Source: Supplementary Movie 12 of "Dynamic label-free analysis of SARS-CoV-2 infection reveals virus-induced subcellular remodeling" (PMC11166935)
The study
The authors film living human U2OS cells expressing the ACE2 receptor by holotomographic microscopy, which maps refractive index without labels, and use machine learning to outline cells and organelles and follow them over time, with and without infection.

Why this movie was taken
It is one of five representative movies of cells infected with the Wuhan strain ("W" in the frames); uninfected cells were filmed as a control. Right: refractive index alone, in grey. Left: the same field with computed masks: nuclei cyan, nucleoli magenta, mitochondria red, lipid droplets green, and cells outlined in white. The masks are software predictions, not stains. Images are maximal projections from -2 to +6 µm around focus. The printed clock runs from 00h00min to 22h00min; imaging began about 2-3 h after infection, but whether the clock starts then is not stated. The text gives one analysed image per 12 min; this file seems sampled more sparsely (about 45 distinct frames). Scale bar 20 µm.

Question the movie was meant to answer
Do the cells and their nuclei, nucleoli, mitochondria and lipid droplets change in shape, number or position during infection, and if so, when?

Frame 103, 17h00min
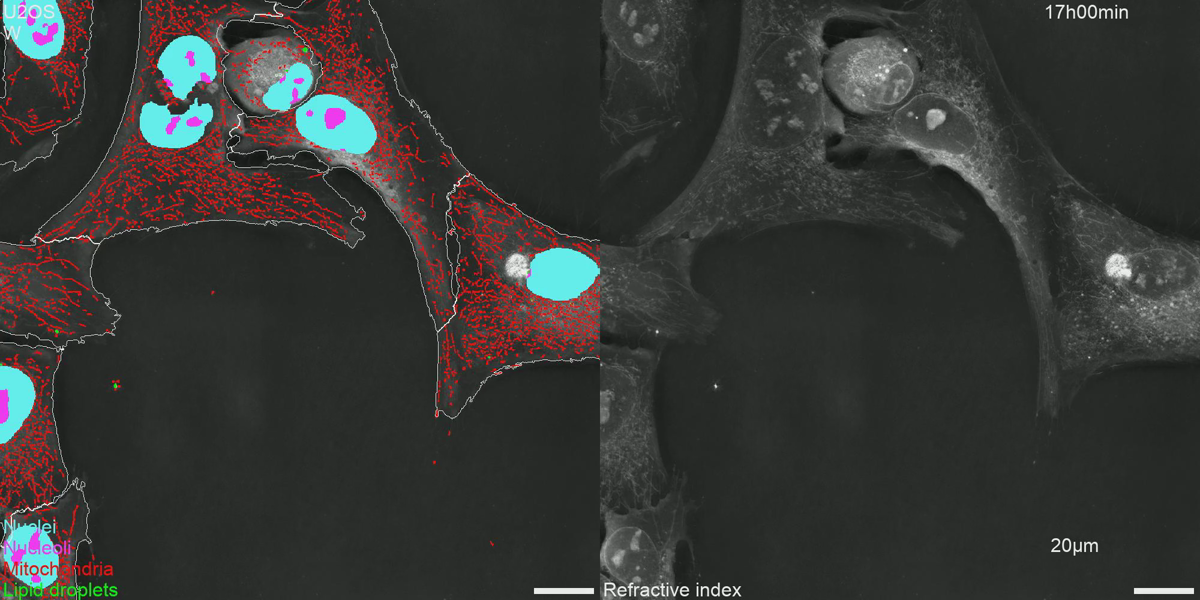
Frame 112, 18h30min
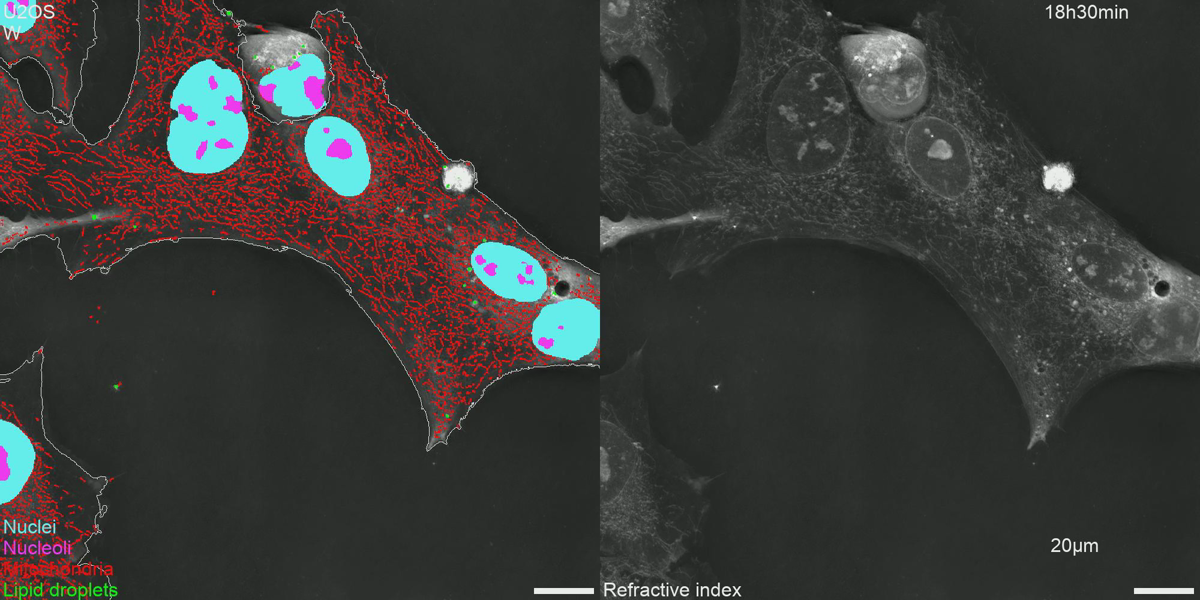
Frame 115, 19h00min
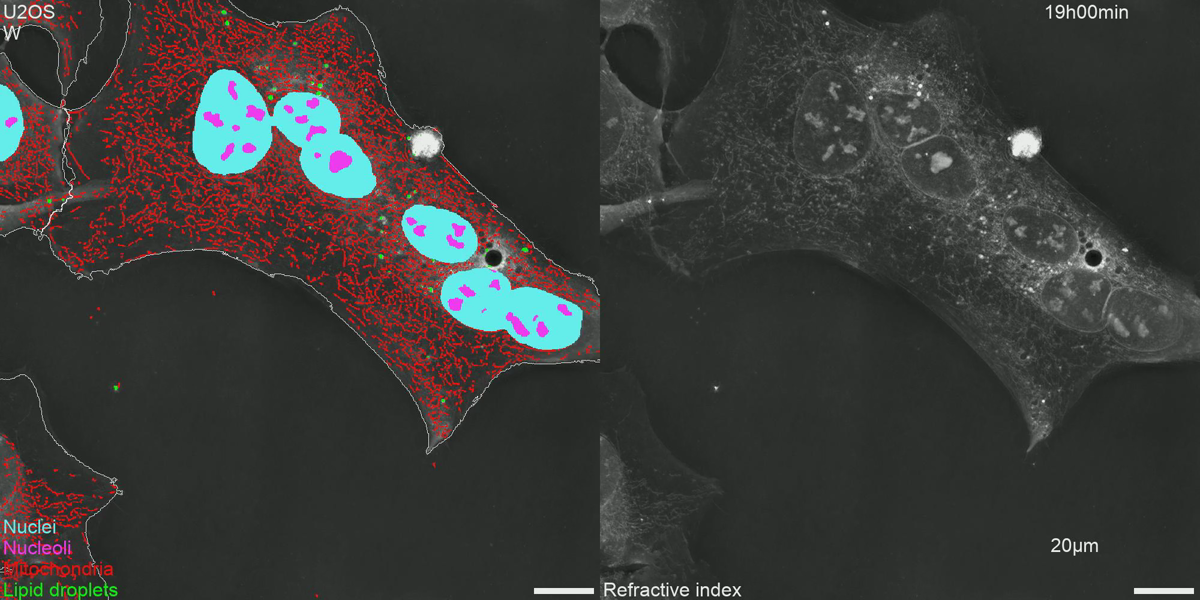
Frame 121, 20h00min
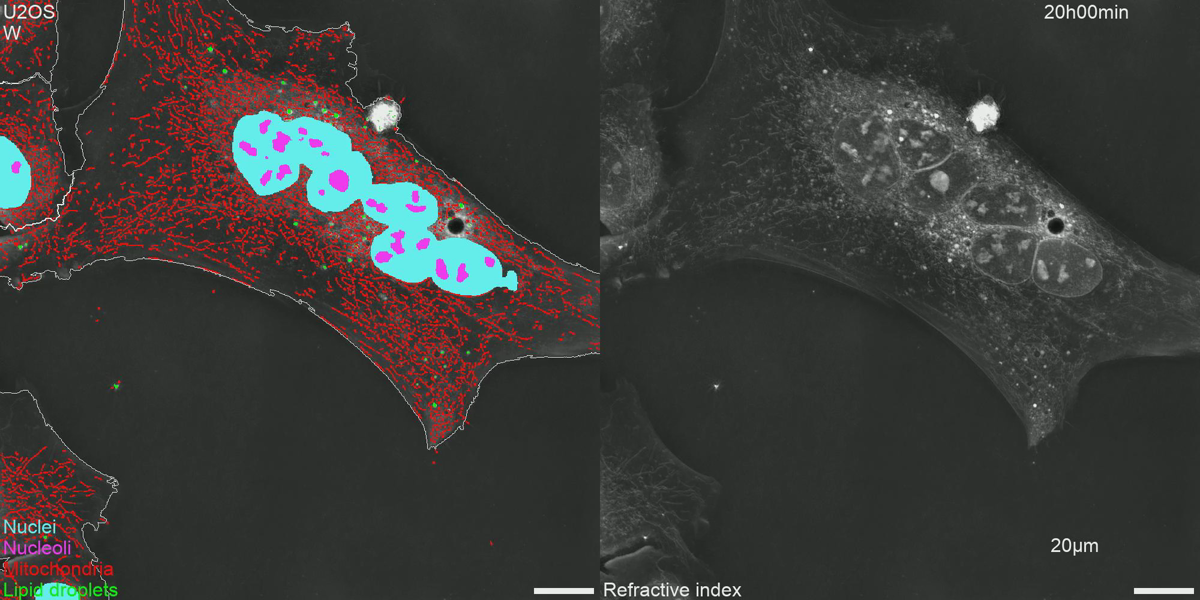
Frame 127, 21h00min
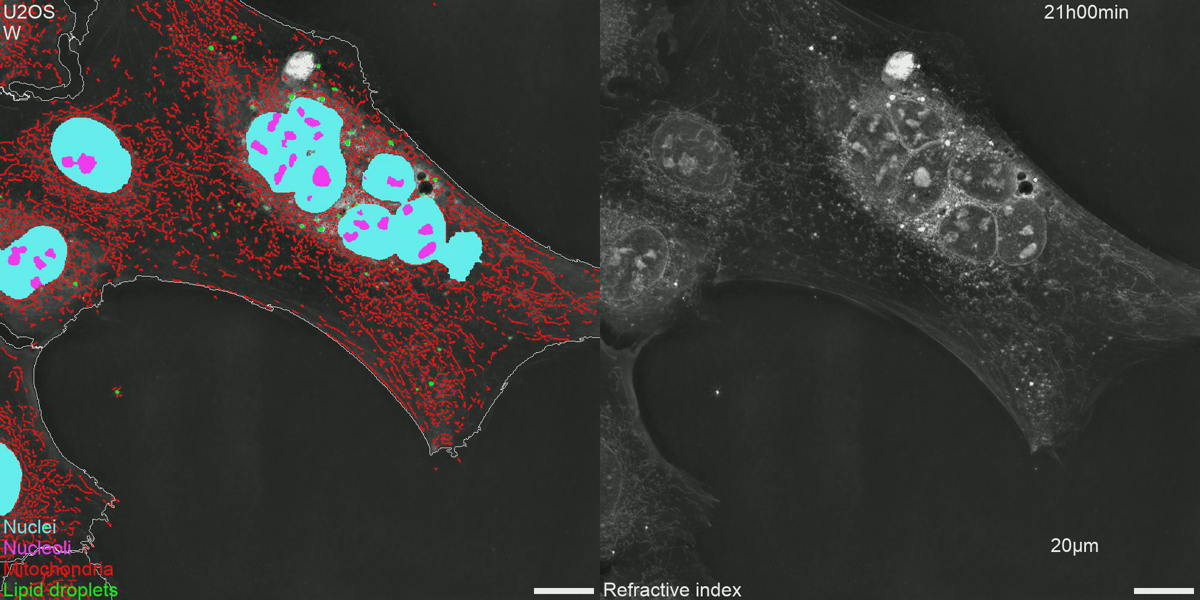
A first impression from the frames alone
Sustained lipid-droplet rise during apparent cell fusion, ending with droplets inside the nuclear ring. Seen: predicted droplets rise from about 5 at 17h00min to about 16 at 18h30min, 24 at 19h00min and 36-41 at 22h00min. Matching dense granules appear in the raw refractive index. Per area of cell the rise is from about 0.5 to 3 per 1000 µm², so it is not just more cytoplasm in view; two sampled controls stayed at 0.5-1.7. The Syncytin-1 comparison noted earlier showed a fall, so fusion alone may not cause it. Known: SARS-CoV-2 raises droplet numbers in other human cells (PMC7773323). Inference: infection drives triglyceride storage, perhaps near viral replication organelles. Spreading that exposes droplets once hidden in thick cells could contribute.

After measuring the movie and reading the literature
Fat droplets increase as infected cells fuse
As coronavirus-infected cells merge into one sheet, more fat droplets are seen, mostly around the clustered nuclei; this is one of the source paper's own main results, and in this clip most of the jump happens just as one cell flattens and another moves into view.

Two things count against the simple reading. Most of the rise is a step, and the step coincides with changes of geometry. Between 18h00 and 19h00 droplet area goes from 0.13% to 0.29% of cell area; afterwards it ends at 0.36%. After 19h00 the density near nuclei is almost flat, 5.5 then 5.8 per 1000 µm². During the step a rounded cell flattens, with droplets appearing round its nucleus, and the right-hand cell's nuclear region enters the field. The right side already carried more droplets at 17h00.

The rise itself is there. Masks in cells go from 22 at 17h00 to 63 at 22h00, and from 1.76 to 4.23 per 1000 µm². Median peak brightness of masked droplets about doubles at 19h00, while nucleoli change little. So bright granules really do become more common; many of the early masks are dim and may be false. Only 3 to 7 masks lie in gaps between nuclei at 21h00-22h00.

Across movies, droplet masks rise in 2 of 2 infected movies and in 0 of 2 controls and 0 of 2 Syncytin-1 movies. Against this, raw spots also rose in one control (9.4 to 16.0) and one Syncytin-1 movie (12.9 to 17.3), so raw spots are not specific. Movie 17 at its highest has more masks per area (7.99) than this movie (4.40), and control Movie 2 has a larger density ratio from very low counts. In absolute gain over 4.5 h this movie still exceeds every window of those four.

I judge that infection-linked accumulation contributes in this clip at about 0.75, and that more than half of the step is exposure or arrival at about 0.6. Cause, lipid identity, triglyceride synthesis and closeness to replication organelles are untested here. They would need a lipid dye, a viral marker, 3D counts, DGAT1 inhibition and a fusion block.

The finding is the source paper's own. The text reports growing droplets in the nuclei-clustering zone, a massive increase in Wuhan and Omicron but not in control or Syncytin-1 cells, and growth generally following early fusion. Fig. 4B plots it, Fig. 5 ties it to infection markers and EM, Fig. 6B links syncytium and droplets, and Fig. 7A and Supplementary Figs 7-9 show it. Earlier work reports droplet increase and DGAT1 dependence in other cells. What remains is a caution about reading one field's jump as synthesis.

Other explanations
1. Exposure by flattening plus entry of the right cell, as the whole explanation of this clip: about 0.2; as most of the step, about 0.6. For: timing and place, plateau near nuclei after 19h00. Against as the whole: Movie 9, and small later growth in total LD area.
2. Fusion alone: about 0.05. Against: 0 of 2 Syncytin-1 movies show a net LD rise, though Movie 17 recovers late and Fig. 4B shows a longer upper tail in Syncytin-1 cells (about 0.4 to 1 pg per cell, versus over 20 pg in Wuhan).
3. Culture age or density: about 0.05. Against: 0 of 2 controls rise in LD masks. For: raw spots rise in Movie 5.
4. Endolysosomes or debris for a substantial share: about 0.1. No dye in this clip; the mask method scores precision 0.90 and recall 0.66 against its reference (Fig. 2G).
5. Focus, contrast or video colour noise as the main cause: about 0.1. Early dim masks and late nuclear contrast are real concerns; against, LD peak grey doubles at 19h00 while nucleolar grey rises by about 4-15%.

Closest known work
Nearest: PMC11166935 (source, opened): the same result in the same cells and movie set; differs only in giving no timeline for this field. Left as new: only the caution about flattening and cell entry in this clip.
PMC7773323 (opened passages): more LDs in infected monocytes, A549 and endothelial cells, DGAT-1 inhibitor blocks it; fixed staining, no live fusion series.
PMC9203258 (opened passages): LDs per 293T-ACE2 cell 0, 6.7, 21.5 at 8, 24, 48 h; four of five tested viral proteins induce LDs; a DGAT1 inhibitor prevents the rise; no LD-dsRNA colocalisation; no live fusion series in the passages read.
PMC8548329 (not opened, abstract start only): nucleocapsid drives DGAT1/2 expression.

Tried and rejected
Repeated frames: only 45 distinct frames used. Debris and the 08h30 bright frame: bright blobs masked; 08h30 lies outside the window. Area growth alone: rejected, since density and area fraction rise. Raw spot counting as an independent check: it finds the large Movie 9 rise (8.8 to 31.0), but it is not specific, because it also rises in control Movie 5 and Syncytin-1 Movie 17; I lean on masks and their brightness instead. Matched 4.5 h windows: this movie is highest in absolute density and area gain among it and the 4 non-infected movies, but not in density ratio. Post-step growth near nuclei: came out almost flat, against a sustained rise. Per-cell budget: not possible, as borders vanish and cells cross the field edge.

